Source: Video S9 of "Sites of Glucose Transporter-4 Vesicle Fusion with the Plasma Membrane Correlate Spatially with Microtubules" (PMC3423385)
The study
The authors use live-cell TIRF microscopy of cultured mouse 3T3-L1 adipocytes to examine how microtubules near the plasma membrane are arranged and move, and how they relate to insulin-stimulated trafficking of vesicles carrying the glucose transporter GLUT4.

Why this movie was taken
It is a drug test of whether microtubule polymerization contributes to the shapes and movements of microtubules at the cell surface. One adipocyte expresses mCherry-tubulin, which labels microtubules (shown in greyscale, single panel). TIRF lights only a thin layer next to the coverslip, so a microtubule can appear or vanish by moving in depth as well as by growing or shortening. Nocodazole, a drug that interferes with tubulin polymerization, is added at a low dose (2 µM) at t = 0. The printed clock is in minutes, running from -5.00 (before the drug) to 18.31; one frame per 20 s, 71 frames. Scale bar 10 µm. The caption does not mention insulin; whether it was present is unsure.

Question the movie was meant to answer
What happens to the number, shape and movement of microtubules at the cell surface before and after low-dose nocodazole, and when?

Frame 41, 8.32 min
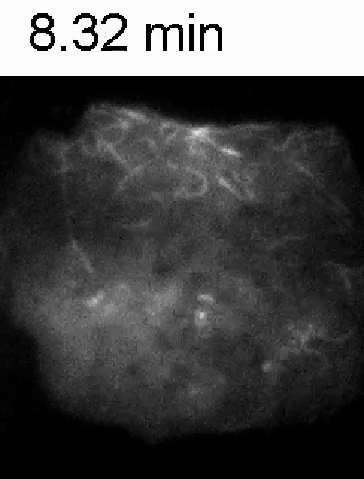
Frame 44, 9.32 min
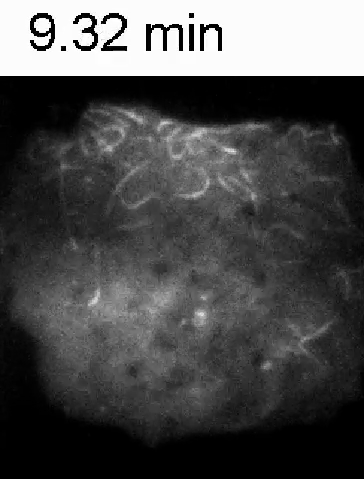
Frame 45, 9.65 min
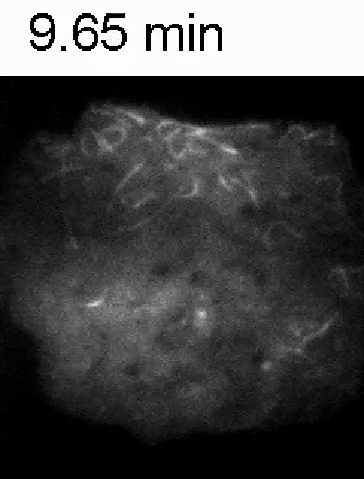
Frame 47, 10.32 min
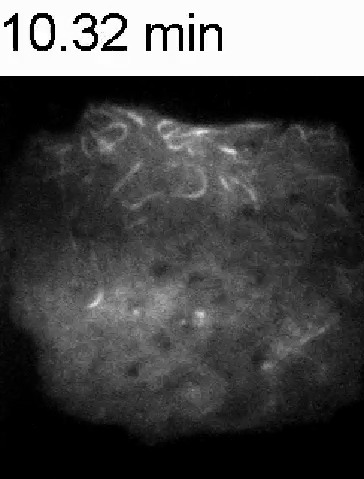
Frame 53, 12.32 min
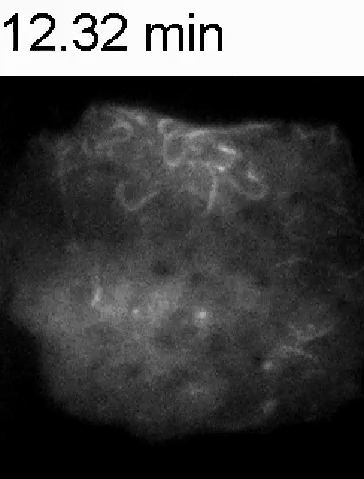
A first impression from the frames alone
A small fixed arch carries a loop beneath it that repeatedly opens, closes, disappears and re-forms. Frames show a small rounded arch at nearly the same place against the margin from about 8.3-9 min to the end, under nocodazole. Below it, a second loop is a tight U at 9.32 min, rounder and longer by 12.32 min, a closed oval at 13.65-14.31 min, unclear at 14.98-15.31 min, visible again at 15.65 min, more angular later and a narrow U at 18.31 min. The notes treat these loops one by one; the fixed arch with a recurring loop was not pointed out. Inference: a held segment may repeatedly receive and release slack from motors, so one site would buckle again and again without growth. Successive different polymers held by the same anchor are also possible.

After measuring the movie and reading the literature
A microtubule loop changes length below a stable arch
In one fat cell treated with low-dose nocodazole, a small curved piece of microtubule stays in place at the cell edge for over ten minutes while a loop seen just below it shortens and lengthens at least twice.

The first reader reported a fixed arch at the cell edge, with a loop beneath it that comes and goes, under a drug that should stop microtubule growth. The evidence is one site in one cell. The tests that would show holding, motors or filament identity cannot be run on this movie.

The arch is real and stable once formed. It settles around frame 39 (7.65 min) and stays within 0.2 µm per axis in 33 of 33 frames, although the template came from many of the same frames. Apex and limb positions agree. Over 3 min its image correlates at 0.60, against 0.05 for the loop and 0.15-0.38 for other curved neighbours; the bright vertex bar is as stable, at 0.68. Local edge drift is too small to explain this. The arch is not original: frames 34-37 show a rearrangement.

The loop is seen in 27 of 28 frames from 44 on. Its bottom moves from y 156 to 147, to 164, to 152, to 162, to 155, then to 160 and later 163, at 11 px per µm. Two cycles are clear, a third weaker. A faint filament at y~165 overlaps the first deep position, so the second cycle, with intermediate positions in frames 57-60, is the cleaner evidence. Complete disappearance is not supported: only frame 61 lacks a loop.

The best account is slack in a held microtubule being fed in and drawn out, probably by motors. This is inference. Fitted necks wander by about 1 µm, and arch intensity does not significantly follow loop depth. A loop tilting in depth, or different filaments at 20 s per frame, could give much of the same picture.

The motif is in the paper's drug-free movies. In Video S4 a loop grows from and withdraws to a neck; in Video S7 and Figure 4A a loop withdraws while the arch above it remains. Neither repeats the cycle, nor did the Video S2 frames viewed. The authors describe loops threaded through fixed locations and continued movement in nocodazole. Figure S2B, from this experiment, was not available.

The nearest outside paper, PMC4790857, describes bends forming against transient pinning points. It simulated repeated cycles but did not see them in cells, because pins lasted under about a minute. Its cycles change bend orientation; this loop changes length on one side. What is left as new is a repeated length change at one long-lived site, seen at least twice: a modest new case of a known kind. Faster two-depth TIRF with photobleached marks would decide it.

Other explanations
1. Depth change: one loop of fairly constant length tilts or lifts out of the TIRF layer (about 25%). For: dropout at frame 61, faint frame 54, z-displacements reported in the paper. Against: smooth movement of a rounded bottom in 57-60. Untestable here.

2. Successive microtubules at the same place, or a crossing filament taken for the loop bottom (about 17%). For: 20 s frames, large jump f51 to f52, static filament at y~165, wandering necks. Against: intermediate positions in 57-60 and a similar outline in most frames.

3. Polymer growth and shortening (about 2%). Against: nocodazole, no visible end, two-way change.

4. Drift, focus or display artefact (about 1%). Against: edge within 1.5 px, arch unchanged beside the loop, no repeated frames.

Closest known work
Nearest: PMC3423385 (source, opened). Same: threaded loops, fixed points, motion under nocodazole, withdrawal beside a remaining arch. Left as new: repeated change at one site.

PMC4790857 (opened), nearest outside paper: LLC-PK1 cells; segments are transported toward stationary pinning points, bends relax on release, no plus-end growth needed; dynein implicated. Simulated bends oscillate, but 'we did not observe limit cycles with multiple periods because pinning points were too short-lived' (typically 20-40 s). Differs: here the arch lasts over 10 min and the loop changes length on one side, not the simulated change of bend orientation; pinning and motor are unproven.

PMC12056559, PMC8728166 (titles and abstracts only): modelled beating of pinned or clamped filaments.

PMC2695801, PMC2042173, PMC3768200 (tried, not in the open collection): not read.

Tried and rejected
Complete disappearance and re-formation: only frame 61 lacks a clear loop. Arch as a permanent structure: it settles here around frames 36-40. Slack exchange: no significant correlation. Fixed necks: not shown by the fit. Fit score as detection: null positions overlap it. Automatic S4 loop segmentation and S7 upper-arch peak failed; S4, S2 and the S7 arch were judged by eye, and only the S7 lower-loop peak in frames 1-9 was used. A fixed period was not tested: too few cycles.

